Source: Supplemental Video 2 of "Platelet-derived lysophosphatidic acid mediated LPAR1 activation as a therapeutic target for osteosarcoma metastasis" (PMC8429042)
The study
The authors work with human osteosarcoma cell lines, platelets from healthy donors and mouse models of lung metastasis. They test whether molecules released by platelets, including the lipid mediator lysophosphatidic acid (LPA), act on osteosarcoma cells.

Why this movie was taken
It is the vehicle control of a set of four time-lapse movies, two cell lines (MG-63 and HuO9) each given either 100 nM LPA or PBS. Here MG-63 human osteosarcoma cells in culture are treated with PBS only, without LPA. There is a single panel of greyscale transmitted-light images that look like phase contrast, with no fluorescent marker visible or stated. A clock at lower right runs from 0:00 to 3:45 in the frames supplied; its unit is not printed but is most likely hours:minutes. Frame interval, exact time of PBS addition and scale are not stated, and there is no scale bar.

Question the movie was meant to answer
How do the shape, edges and movement of MG-63 cells behave over this period in PBS alone, as the comparison for cells given LPA?

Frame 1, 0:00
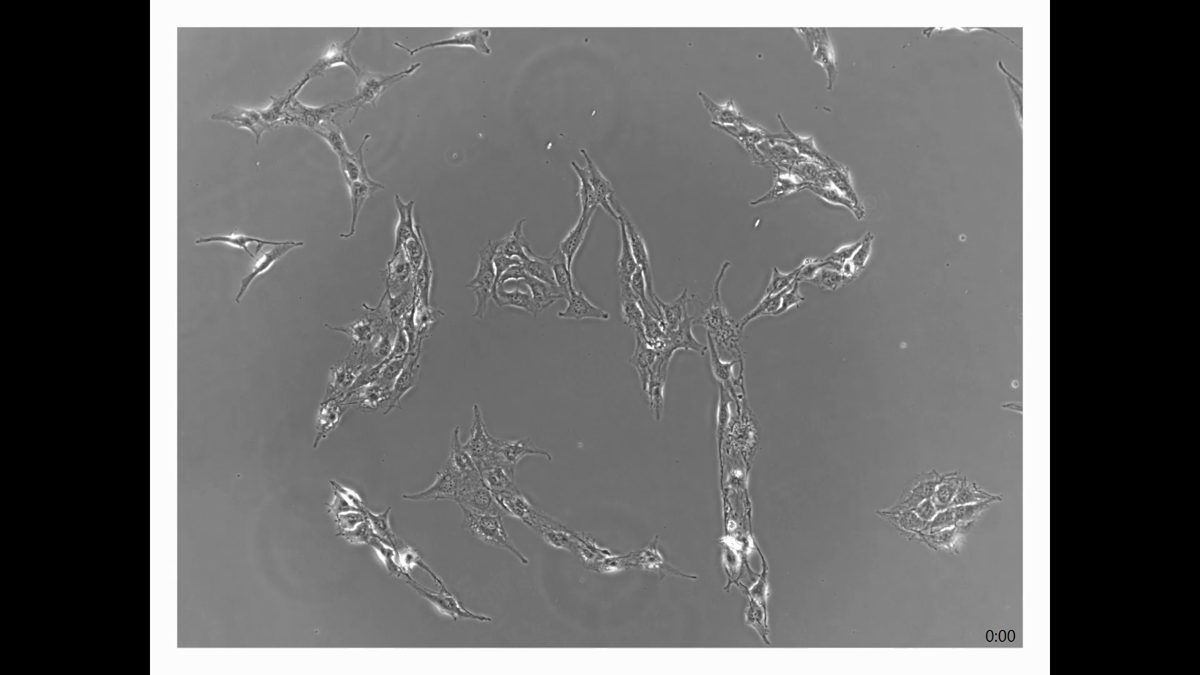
MG-63 cells are osteoblast-like human osteosarcoma cells that crawl on the dish by coupling actin to adhesions. Actin polymerisation, driven largely by Rac and Arp2/3, pushes the edge out, integrin adhesions grip the substrate, and Rho-driven myosin contraction pulls the rear in. In other cells, LPA acts through G-protein-coupled receptors to engage both arms, Rho through G12/13 and Rac and PI3K through Gi. This movie leaves that input out, so PBS shows how much the edges and bodies move on basal signalling, including any from serum, if present, or from the cells' own secreted lipids.

At the start the cells are attached and mostly gathered into cords and small islands with bare substrate between them. Most are spindle-shaped or drawn out along their neighbours, and cells at cord ends extend long, tapering processes, which suggests polarised, tensioned cells. One island is more compact, its polygonal cells packed side by side and fringed with short spikes, probably filopodia or retraction fibres. Broad, fan-like lamellipodia are not obvious, although very thin sheets give little phase contrast. A few phase-bright bodies within the cords are thicker or rounded cells, possibly dividing, dying or poorly spread. One frame cannot separate extending processes from retracting tails.

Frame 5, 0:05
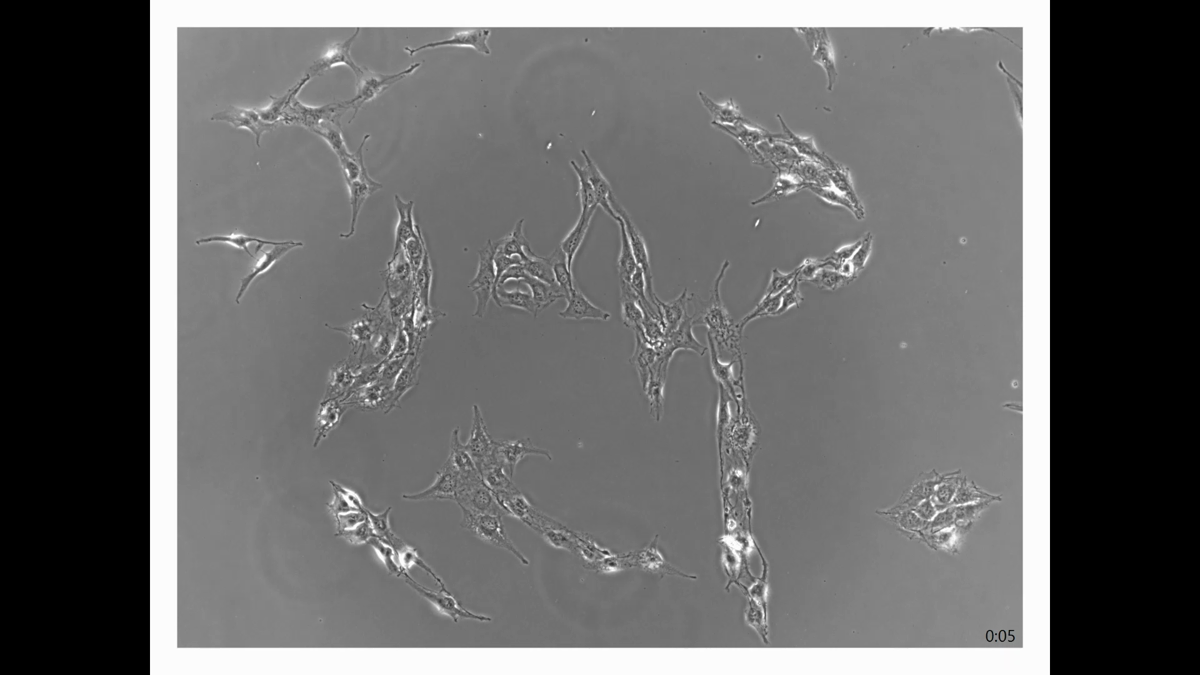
Over these first five minutes (reading the clock as hours:minutes), the MG-63 cells mostly hold their positions. Cords, islands and most long processes keep their outlines, so adhesion and contractile tension look close to balanced, and PBS brings no immediate collective contraction or spreading.

The clearest edge change is in the spindle cell at the upper border, whose thin, hooked process shortens while its body barely moves. Local adhesion release followed by actomyosin pulling probably explains this, but it could be either a withdrawn protrusion or a retracting tail. In the compact island, a cell on the lower margin looks brighter and thicker, perhaps contracting or starting to round up; the change is too small to call mitosis. The island's fringe of spikes shows only minor rearrangement, and no broad lamellipodium appears.

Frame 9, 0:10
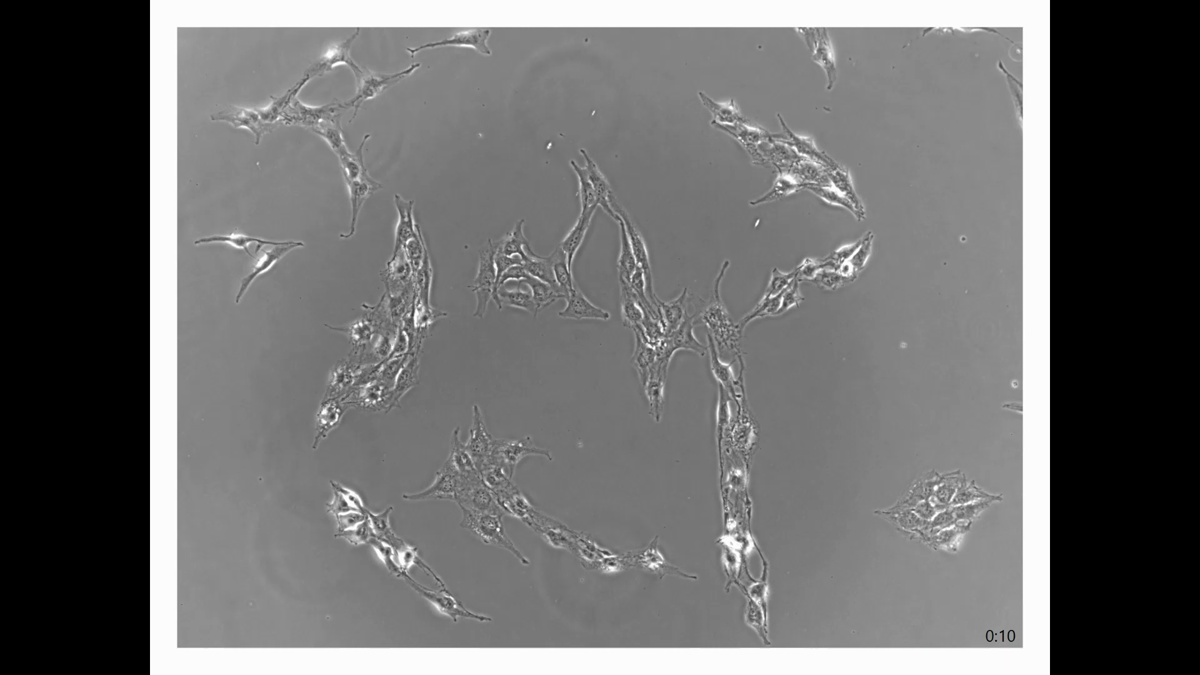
The MG-63 cells remain close to mechanical balance: their cords, islands and most long processes keep the same layout, and only individual edges adjust. In the compact island, the lower-margin cell that had looked thicker loses about half of the brightness it had gained and keeps an attached, irregular edge. It has therefore not committed either way: a brief actomyosin contraction that is relaxing would fit, but so would a hesitant start to rounding, so mitotic entry stays open. The illumination of the whole field also steps up here, which makes a small change in one cell's halo weak evidence.

The island's pointed corners stay anchored while the short spikes between them shift slightly, consistent with adhesions holding the tips as actin turns over along the margin. The upper spindle cell's hooked process shortens only a little more, so its earlier withdrawal has not become sustained rear retraction. In PBS, basal activity over these five minutes produces local edge remodelling without clear net migration or broad lamellipodia.

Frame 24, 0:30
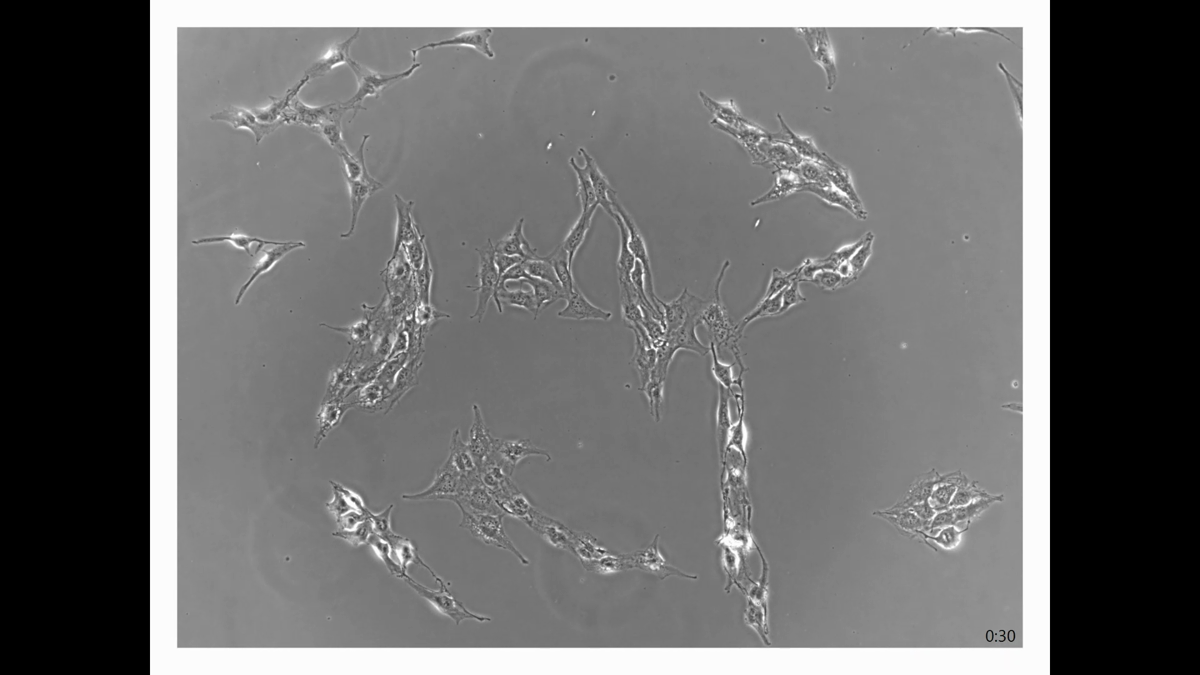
Individual MG-63 cells now withdraw and round while the cords hold their positions. In the compact island, the lower-margin cell pulls in from about 0:15 to a rounded, bright-rimmed body, leaving thin strands that may be retraction fibres, and by 0:25 to 0:30 dark bands cross its centre. Chromosomes aligning on a spindle would look like this, so mitosis is now likelier than contraction alone, although the cell has not divided.

In the long vertical cord, a granular cell that bulged from the side pulls in between 0:20 and 0:30 to a narrow, phase-bright spindle. Loss of lateral adhesion under actomyosin tension would explain this fast change, either as a contraction or as the first step of rounding. Where the central cord nears the top of this one, a spiky cell keeps its flat shape and its concave lower edge, as expected of a contractile actin arc held between adhesions.

At the upper border, the spindle cell finishes withdrawing its hooked branch, and a thin strand now joins its tail tip to a neighbour's process. PBS cells are thus active locally without marked net migration.

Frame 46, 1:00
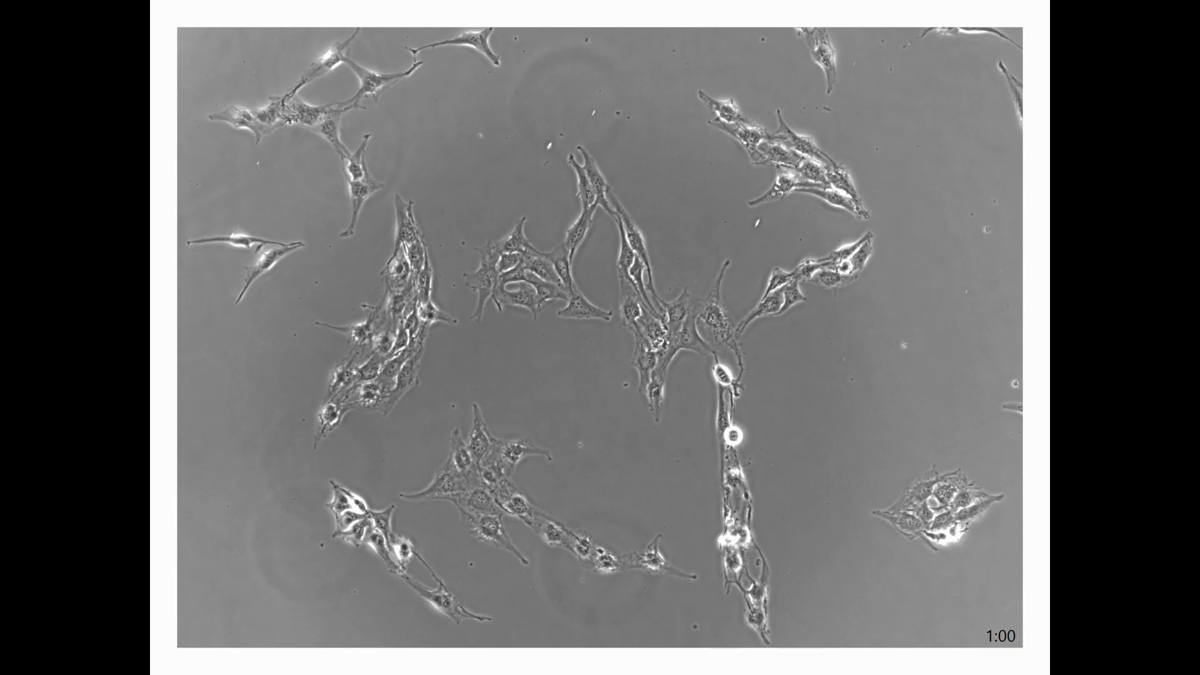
Cell division now accounts for the largest shape changes in these MG-63 cells, with three probably in mitosis at once, while most cords and processes hold their layout. In the compact island, the lower-margin cell stays round around a dark central bar, probably the metaphase plate, until 0:45. It is two bright lobes by 0:50, with irregular, blebbed edges by 1:00, which fits anaphase and cytokinesis. Apoptotic blebbing would not readily explain the plate-then-two-lobes sequence.

In the vertical cord, the narrowed spindle cell becomes a sphere by 0:35 and stays round with a dark bar inside, which favours mitotic rounding over simple contraction. The cell above it never becomes spherical, but dark bands cross its waist from 0:35, probably another plate. By 1:00 it is brighter and longer with more widely spread bands, perhaps early anaphase.

In other cells, CDK1 and cyclin B1 drive focal adhesion disassembly (PMC9106588), Ect2 and RhoA stiffen the actomyosin cortex (PMC3763371), and osmotic swelling helps round the cell (PMC7423972). Rounding in PBS therefore needs separating from any LPA-driven contraction.

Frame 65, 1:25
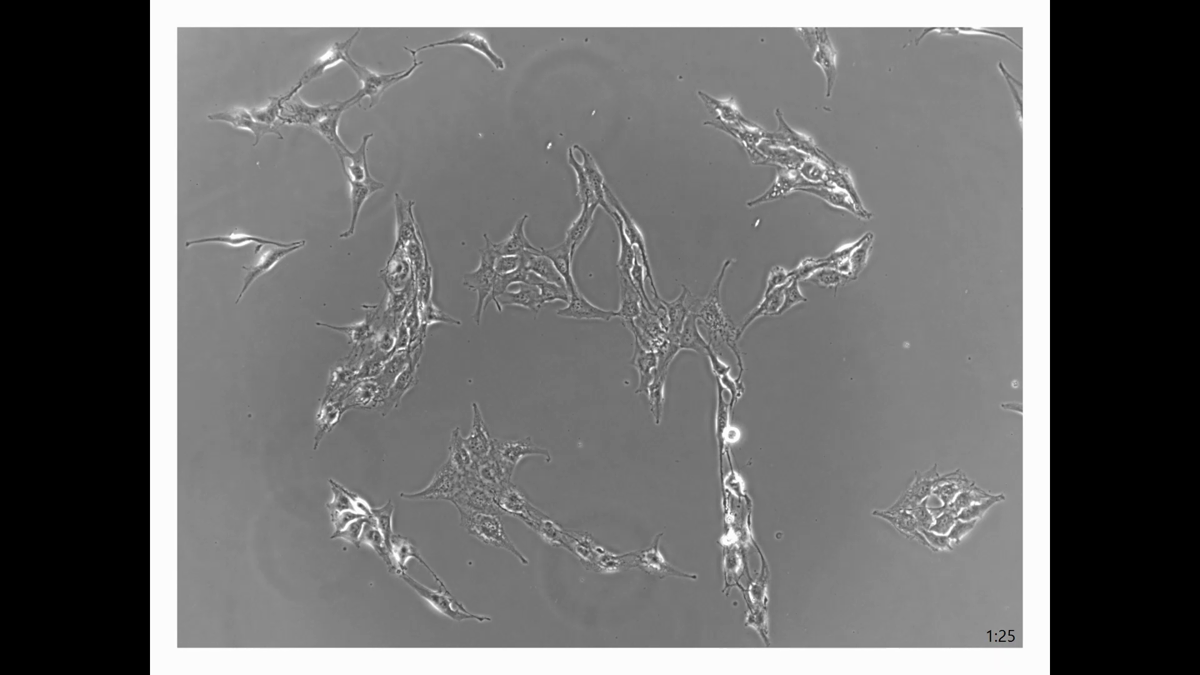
Two MG-63 cells complete division and return to the flat, adherent state, showing that PBS cells can exit mitosis normally. The cell at the top of the vertical cord, whose spread dark bands were probably separating chromosome sets, is two bright lobes by 1:05, as expected of cytokinesis. Its daughters lengthen from about 1:15 and now form thin spindles along the cord. The compact island's daughters also flatten among their polygonal neighbours. In other cells, falling CDK1 activity relaxes the mitotic cortex and lets integrin adhesions rebuild, while retraction fibres guide respreading; that probably happens here.

The sphere below stays round, perhaps held in metaphase by the spindle checkpoint, though arrest or death remains possible. The next cell down draws up and brightens, leaving thin strands toward the sphere, from contraction or early rounding. In the upper-right cluster, a cell rounds and shows a dark central bar from 1:15, probably a new metaphase plate.

Slow protrusion also continues: the central group's lower cell reaches the neighbouring cord across bare substrate by 1:25. Other cords keep their layout, so most spreading is post-mitotic recovery rather than migration.

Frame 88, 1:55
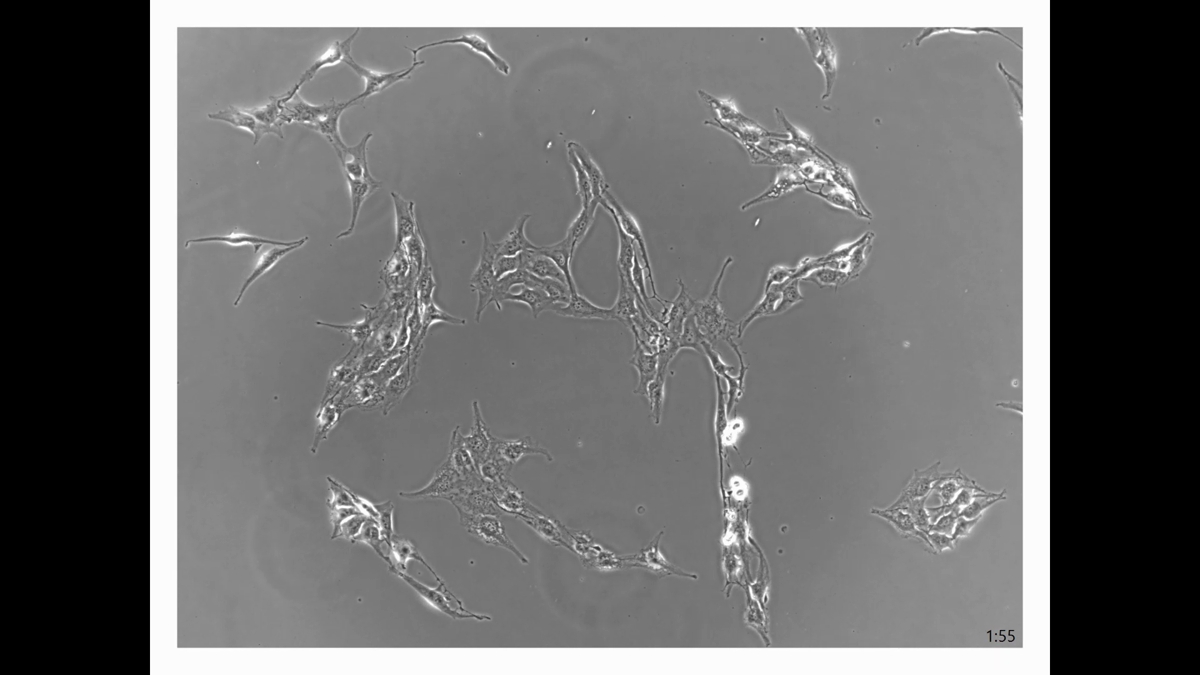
Three MG-63 cells enter anaphase or cytokinesis in PBS, so division still drives the largest shape changes. The sphere in the vertical cord stays round until 1:40, then is two bright lobes by 1:45, with irregular edges soon after. That settles the doubt about arrest or death: this was a productive mitosis, though a long one, about 70 minutes from sphere to split. The abrupt split after a long wait fits checkpoint release, then RhoA-driven ring constriction.

The next cell down, which could have been contracting or rounding, becomes a compact oval around a dark band, probably the metaphase plate, and has two lobes by 1:55. Fine strands persist between these cells, probably retraction fibres anchoring them to the dish.

In the upper-right cluster, the cell with the dark bar becomes two bright lobes with dark centres at 1:45, so it divides too, about 30 minutes after its plate appeared. Its lobes dim by 1:55.

The non-dividing cells largely keep their places. One exception is the upper spindle cell, which has given up one of its two front protrusions and extends along the other.

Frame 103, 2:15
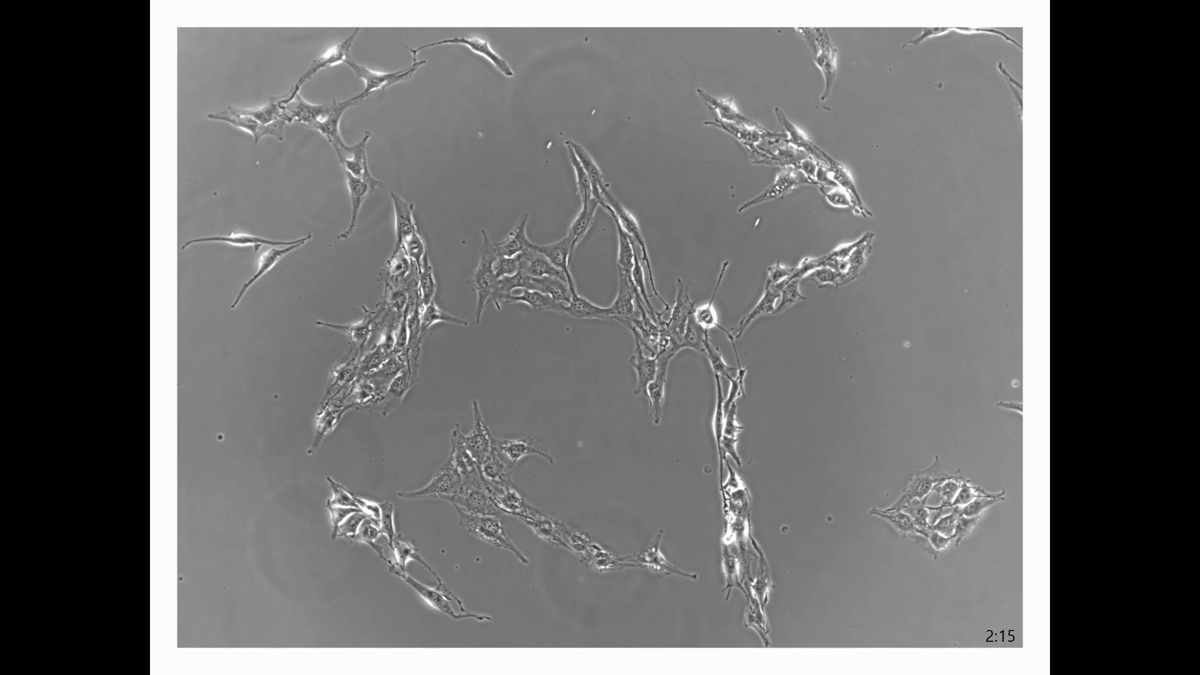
Mitotic exit and mitotic entry now run side by side in neighbouring MG-63 cells. In the vertical cord, both recently divided pairs lose their bright, rounded form. The upper daughters, which split first, have become thin spindles with short lateral spikes along the cord by 2:15, while the lower pair is still thicker and irregular. This order fits cortical relaxation and adhesion rebuilding after cytokinesis, probably guided by the old retraction fibres.

Where the central cord meets this one, a broad, flat cell starts to narrow around 2:00, is compact by 2:05 and is a bright sphere by 2:10, crossed by dark bands at 2:15 that are probably chromosomes aligning. Its long process thins to a strand but the tip barely moves, so adhesions there hold while the body withdraws. Mitotic rounding is the best reading, though only a split would prove it.

Two more cells show probable metaphase plates: one near the top of the left-hand cluster, banded from 2:05, and an oval near the tip of the upper-right cluster, banded by 2:15. The upper-right pair that divided earlier dims and flattens. Other cells mostly hold position.

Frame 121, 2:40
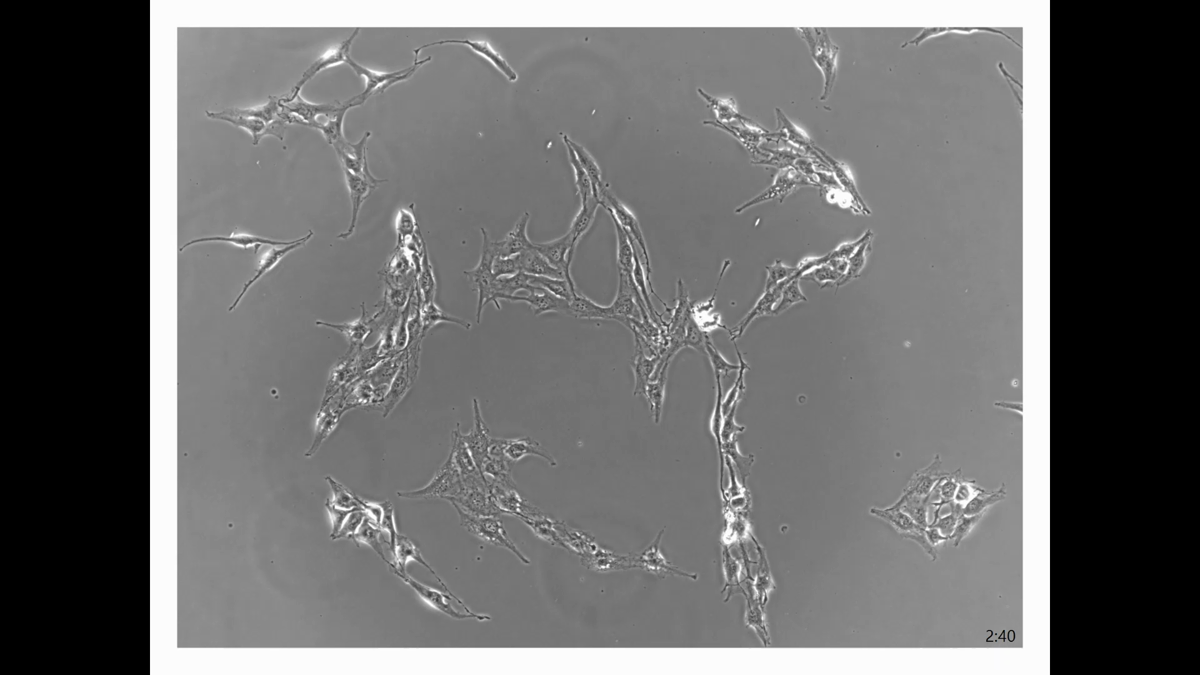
Three MG-63 cells divide within about ten minutes, and the rounded cell where the central cord meets the vertical one is confirmed as mitotic. It stays spherical around dark, probably chromosomal, material until 2:30, is two bright lobes by 2:35 and has ragged, blebbed edges by 2:40. Sphere to split took about 25 minutes, against about 70 for the earlier sphere in the vertical cord. The split fits anaphase and RhoA-driven cleavage, with blebs where cortical tension pushes membrane off weakened cortex. Its thin strand stays anchored at the tip throughout, probably as a retraction fibre.

Near the top of the left-hand cluster, the cell with the dark band becomes bright and lobed at 2:30, and in the upper-right cluster the banded oval becomes two lobes with dark centres at 2:40; both fit cytokinesis. The cell at the left-hand cluster's tip, which lay beyond that divider all along, abruptly withdraws its pointed end around 2:35 and is a bright, rounded body by 2:40, either entering mitosis or contracting. A cell in the compact island shows a dark band from about 2:20 and then brightens, probably in metaphase. Most other cells hold position.

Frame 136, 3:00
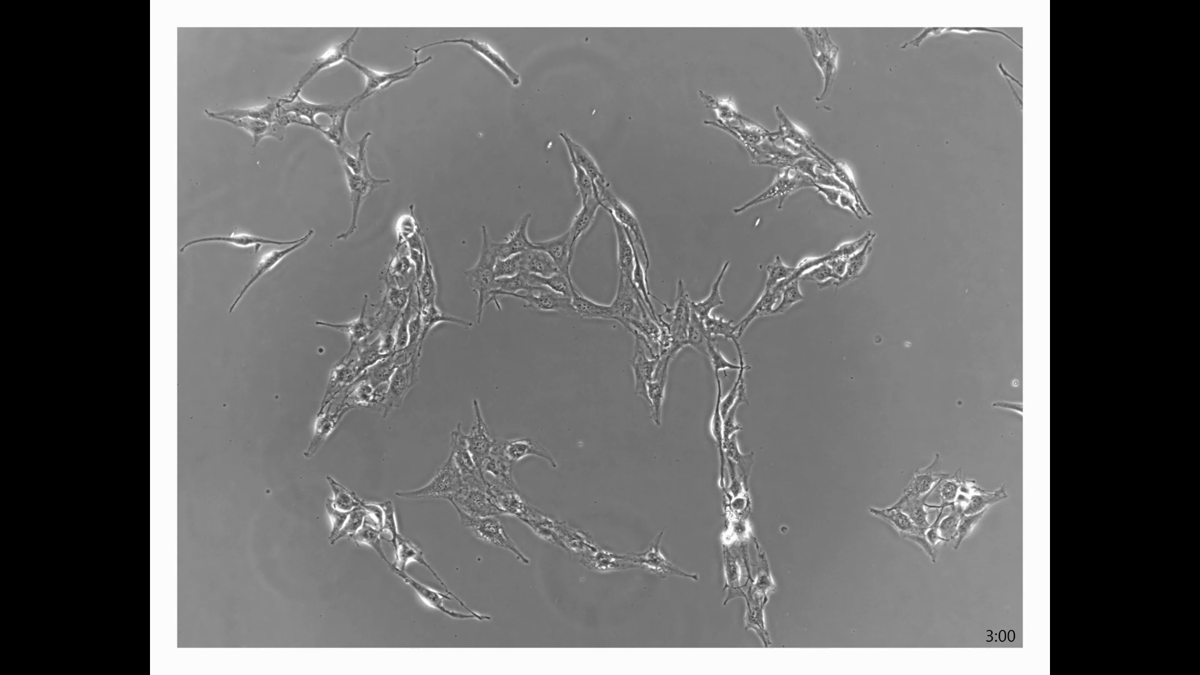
Mitotic exit dominates now, and the daughters at the junction of the central and vertical cords show how quickly MG-63 cells can re-adhere in PBS. Their bright, blebbed bodies dim by 2:50 and flatten into spiky cells by 2:55 to 3:00. One daughter fills the thin strand left at rounding, turning it into a tapered process whose tip has not moved, while the other extends toward the neighbouring right-hand cord. This supports respreading along retained adhesions and retraction fibres, with actin protrusion probably filling the path as cortical tension falls.

In the compact island, the banded cell divides: two bright lobes at 2:50, ragged edges at 2:55, and two dim-centred daughters by 3:00. The upper-right pair also dims and lengthens along its cluster. At the left-hand cluster's tip, the rounded body shows dark bands across it, probably a metaphase plate, so it is a second cell in mitosis rather than a recovering daughter.

In the vertical cord, a bright mass present from the first frame persists without a plate or a split, so piled-up or dying cells are likelier than mitosis. Beside it, a spindle cell on the left edge gains a small bright bulb at its lower end.

